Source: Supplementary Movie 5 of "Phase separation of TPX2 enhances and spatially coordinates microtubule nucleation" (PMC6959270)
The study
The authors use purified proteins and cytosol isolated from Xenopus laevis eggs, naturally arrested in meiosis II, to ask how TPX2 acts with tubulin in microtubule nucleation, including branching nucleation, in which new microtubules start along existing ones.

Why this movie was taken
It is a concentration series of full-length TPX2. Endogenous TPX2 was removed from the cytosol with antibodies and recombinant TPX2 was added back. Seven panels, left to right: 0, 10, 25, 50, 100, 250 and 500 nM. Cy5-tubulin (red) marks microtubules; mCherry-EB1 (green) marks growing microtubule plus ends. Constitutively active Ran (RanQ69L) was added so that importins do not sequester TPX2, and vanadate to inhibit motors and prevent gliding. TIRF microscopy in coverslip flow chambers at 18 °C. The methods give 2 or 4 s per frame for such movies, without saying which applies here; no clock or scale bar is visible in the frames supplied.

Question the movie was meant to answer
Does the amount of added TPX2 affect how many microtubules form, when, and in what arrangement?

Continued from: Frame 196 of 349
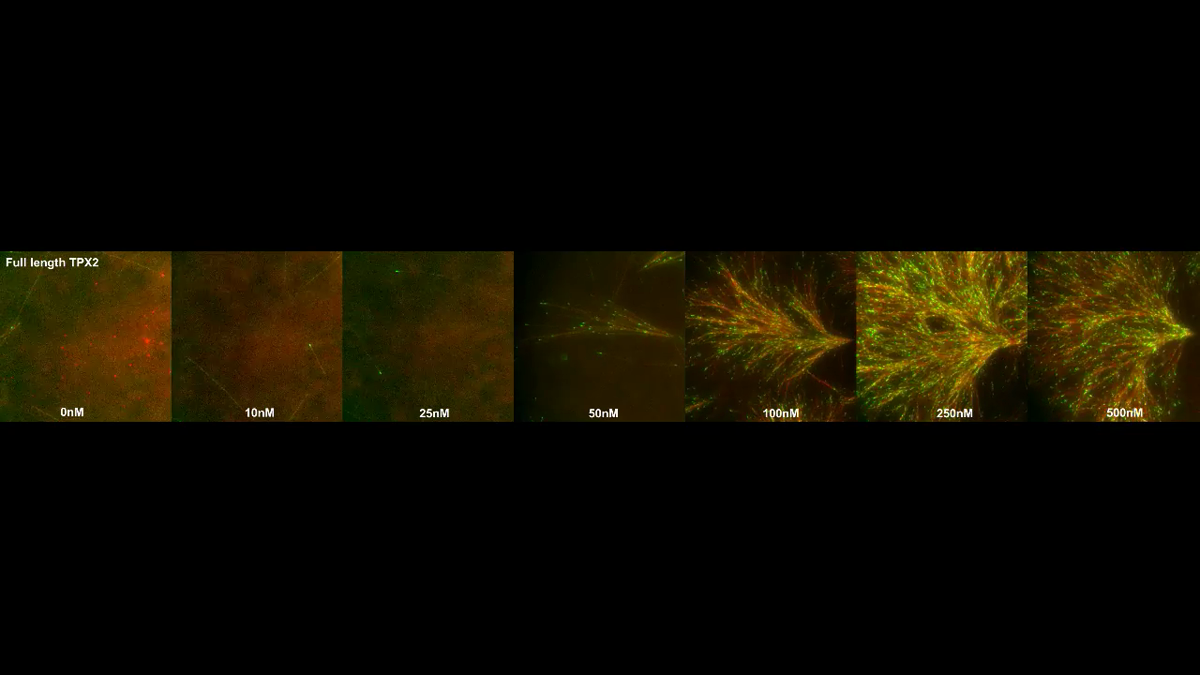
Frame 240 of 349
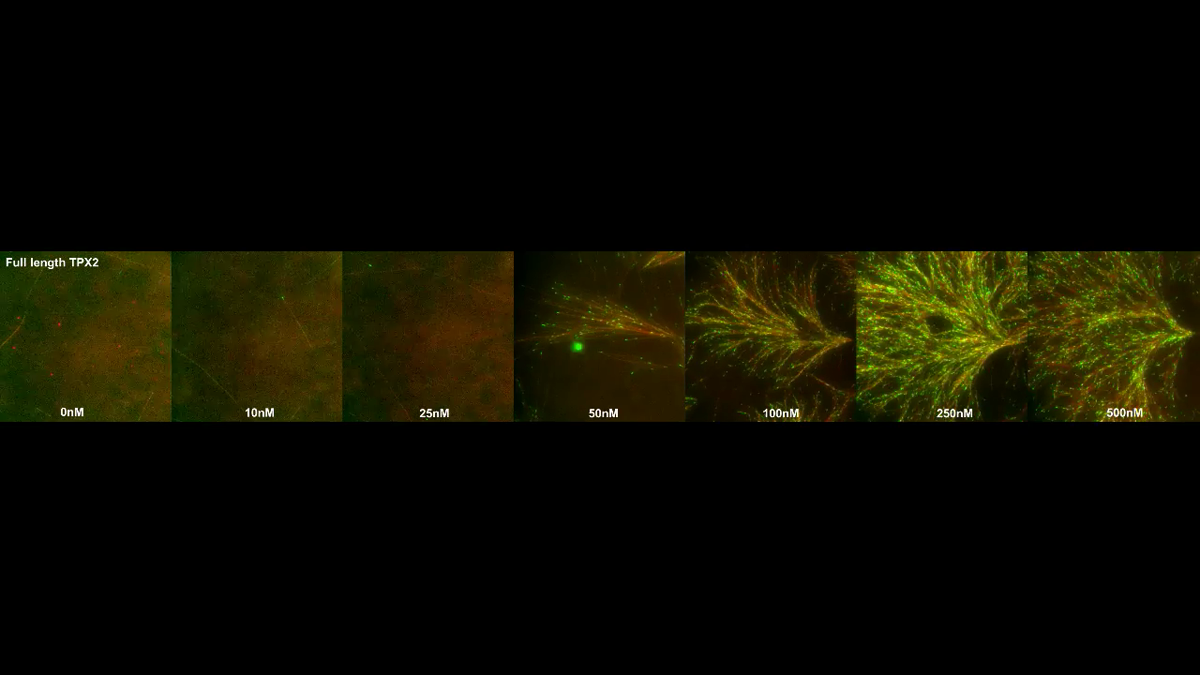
At 50 nM TPX2, branching is still amplifying: over 44 frames (about 1.5 or 3 min), the fan broadens, its EB1 comets roughly double, and tubulin lattice builds toward the vertex. Sparse branching therefore continues at a slow pace rather than stalling, probably because each new microtubule adds template for TPX2 to load. Beside the fan, a few comets travel the opposite way, toward its vertex side. They probably mark an independent microtubule group, and they argue that flow does not impose the fan's shared polarity. The intermittent EB1-bright blob has no filament and is probably a passing aggregate.

At 100 nM the streams keep thinning, and at 250 and 500 nM tubulin signal also fades while comets remain abundant. The cytosol at 10 nM loses about a fifth of its Cy5 signal in the same interval with almost no lattice to lose, so bleaching or a change in illumination probably accounts for part of the fading. At 250 nM the pocket widens and darkens, so the lattice is opening there, not only dimming.

Single plus ends advance steadily at 10 and 25 nM without gaining daughters. At 0 nM the drifting specks dwindle, as expected for aggregates, and the two plus ends that entered together have stopped against the older filament, leaving a bent, tubulin-rich stretch.

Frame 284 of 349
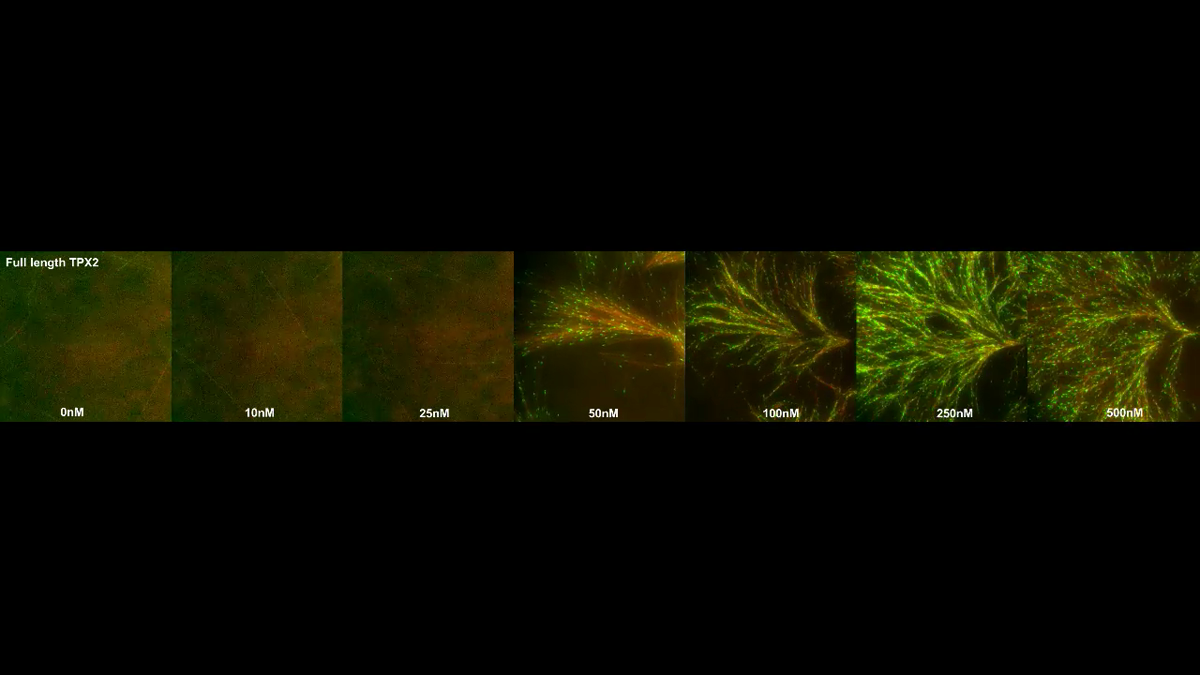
At 50 nM TPX2, branching is still gaining: EB1 comets again about double in 44 frames, filling the space between the fan's main body and lower arm, and the tubulin-rich core extends outward from the vertex. The fan fills in more than it lengthens, as expected if daughters start on lattice already laid down. Lattice is probably accumulating faster than turnover or bleaching removes signal. The field now holds roughly 130 separable comets, about 60% of the number at 100 nM. The dose effect is thus probably not only when amplification begins but also its rate, since 50 nM needs about twice as many frames per doubling as the higher doses did, although each dose is only one field. More comets also enter beside the fan, probably from another group out of view.

At 100 nM the streams thin further and part from the vertex, and at 250 nM tubulin dims relative to EB1, yet comets persist throughout, so growth has not stopped.

At 0 nM one plus end advances steadily near the edge and leaves the field, at 10 nM the long filament elongates while its rear end slowly retreats, and at 25 nM a new lone plus end starts in mid-field. None gains a fan, so the boundary for fans between 25 and 50 nM holds in these fields.

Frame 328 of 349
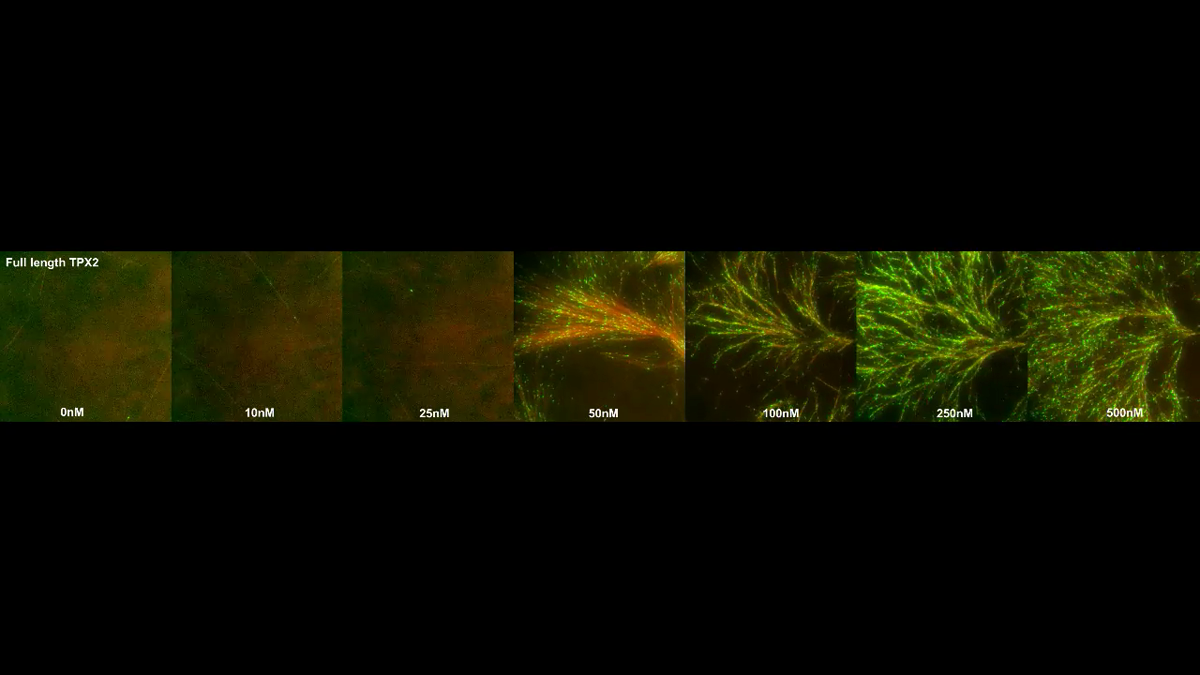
At 50 nM TPX2, the fan is now laying down lattice faster than it gains growing ends. Tubulin signal deepens in the core and along the lower arm, and reaches almost to the far field edge, while separable EB1 comets increase by a little under half, slower than before. Each plus end leaves lattice behind, so polymer can keep building as amplification slows; crowding and comets leaving the field also hide part of any gain. Thin, comet-tipped filaments now spread below the main fan, probably daughters or neighbouring microtubules, and comets still enter from the adjacent edge.

At 250 nM, gaps between streams widen as at 100 nM. Comets persist there and at 500 nM, leaving turnover, bleaching and lifting unresolved.

At 25 nM, one plus end leaves the field and its straight lattice persists; another plus end then starts near that lattice's rear end and grows the opposite way, so it is not a same-polarity daughter. At 10 nM, the long filament's plus end leaves the field and its lattice stays unbroken. An EB1-bright spot partway along it does not move, so it is not a growing end.

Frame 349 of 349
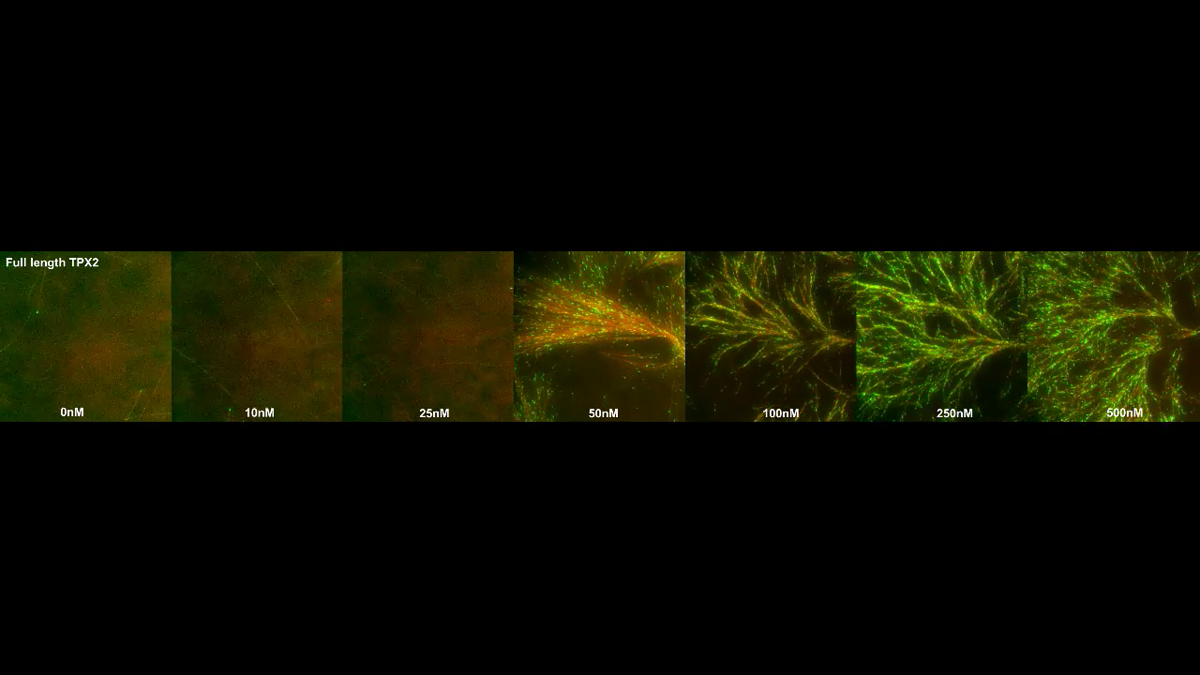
The high-dose arrays are now rearranging more than expanding. At 250 nM, the lattice draws into thicker streams, the old pocket stays open and another gap persists beside it. At 500 nM the arms part from the vertex as lattice there is lost from view, and at 100 nM the streams stay separate. Crosslinking, loss of the oldest lattice or filaments lifting out of the TIRF layer could each do this. Comets still populate the streams, so growth continues. Because the pocket first shrank and then reopened, a fixed local obstruction is unlikely to explain it alone.

At 50 nM, the fan stays comet-rich but gains little extent or number, so visible amplification is levelling off.

Isolated plus ends still advance at 0 and 25 nM without daughters. At 10 nM a new plus end appears near the rear of the long filament, runs along it for about 16 frames and fades without diverging, so it may be a daughter or a second microtubule.

Overall, in these single fields, 50 nM or more supports fans. From 100 to 500 nM comet numbers double about equally fast, and 250 nM leads mainly because it started earlier; 50 nM doubles about half as fast. Comet speed shows no trend with dose, so TPX2 probably limits branching initiation, not elongation.

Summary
In this egg cytosol, branching makes existing microtubules the templates for new ones. From other work, TPX2 loads first, then augmin and γ-tubulin ring complexes start daughters that mostly keep the mother's polarity [PMC6519983, PMC6959992]. At frame 1, 250 nM TPX2 already had a dozen or so EB1 comets, while 100 and 500 nM had short rows. By frame 89 (about 3 or 6 min), all three had polar fans, with 250 nM leading. Comet numbers there doubled every 15 to 20 frames (about 0.5 to 0.7 or 1 to 1.3 min) until the fields filled around frames 110 to 130. At 50 nM, a filament in the corner gained daughters from about frame 3, with their tips leaving the field; a second line of comets became a small fan by frame 196 (6.5 or 13 min) and a dense one by frame 349 (11.6 or 23 min), doubling every 35 to 42 frames. From 0 to 25 nM, single plus ends grew but no fan formed, although one probable daughter peeled off a filament at 10 nM (frames 39 to 74). Late on, the 100 to 500 nM arrays opened into separate streams while comets persisted.

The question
Yes: added TPX2 affects number, timing and arrangement, but the movie answers only partly. At 0 to 25 nM, microtubules stay few. At 50 nM, branching starts early but builds slowly. At 100 to 500 nM, fans are established by frame 89. Median comet speed varies by only about 25% across panels, with no trend, so dose acts on how many plus ends form rather than how fast they grow. Above 50 nM the doubling rates are alike: 500 nM trails 250 nM by a constant 29 frames or so, and 100 nM by about 40 to 50, so the ranking reflects start time rather than an optimum at 250 nM. In other egg extracts comet numbers rose at 0.54 per min, doubling in about 1.3 min, and TPX2 dose set the rate [PMC6519983]. The boundary for fans between 25 and 50 nM is clear only in these fields: that study puts natural TPX2 at 20 to 30 nM and reports branched networks at 25 nM. With one field per dose, unknown time from mixing to frame 1, crowding, field edges and panel-specific display, exact thresholds remain unproven.

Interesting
First, the high-dose fans seem to saturate in rate. TPX2 may stop limiting branching above about 100 nM, with augmin or γ-tubulin ring complexes limiting instead; 500 nM would then lag only because its founder appeared later. Confidence is moderate for the similar rates and low for the cause. Replicate fields aligned to each founder, with augmin varied at high TPX2, would test it. In the paper's importin movie, 100 nM TPX2 without importins fills the field far more slowly, so start times do vary.

Second, daughters at 10 and 50 nM appear near the mother's rear end, as reported for branches near minus ends [PMC6519983]. Older lattice has had longest to collect TPX2, which would favour this place. Confidence is moderate, from a handful of events; labelled TPX2 and mapped branch positions would tell.

Third, old lattice disappears first: lone filaments at 10 and 25 nM retreat from the rear, and the late 100 and 500 nM arms part from their vertices. This could be minus-end loss, lifting out of the TIRF layer or, for lone filaments, residual sliding. Cy5 signal also falls in cytosol with almost no lattice, so dimming alone is not turnover. Confidence is low for the cause; fiducial marks on the lattice and a second tubulin colour would separate these.

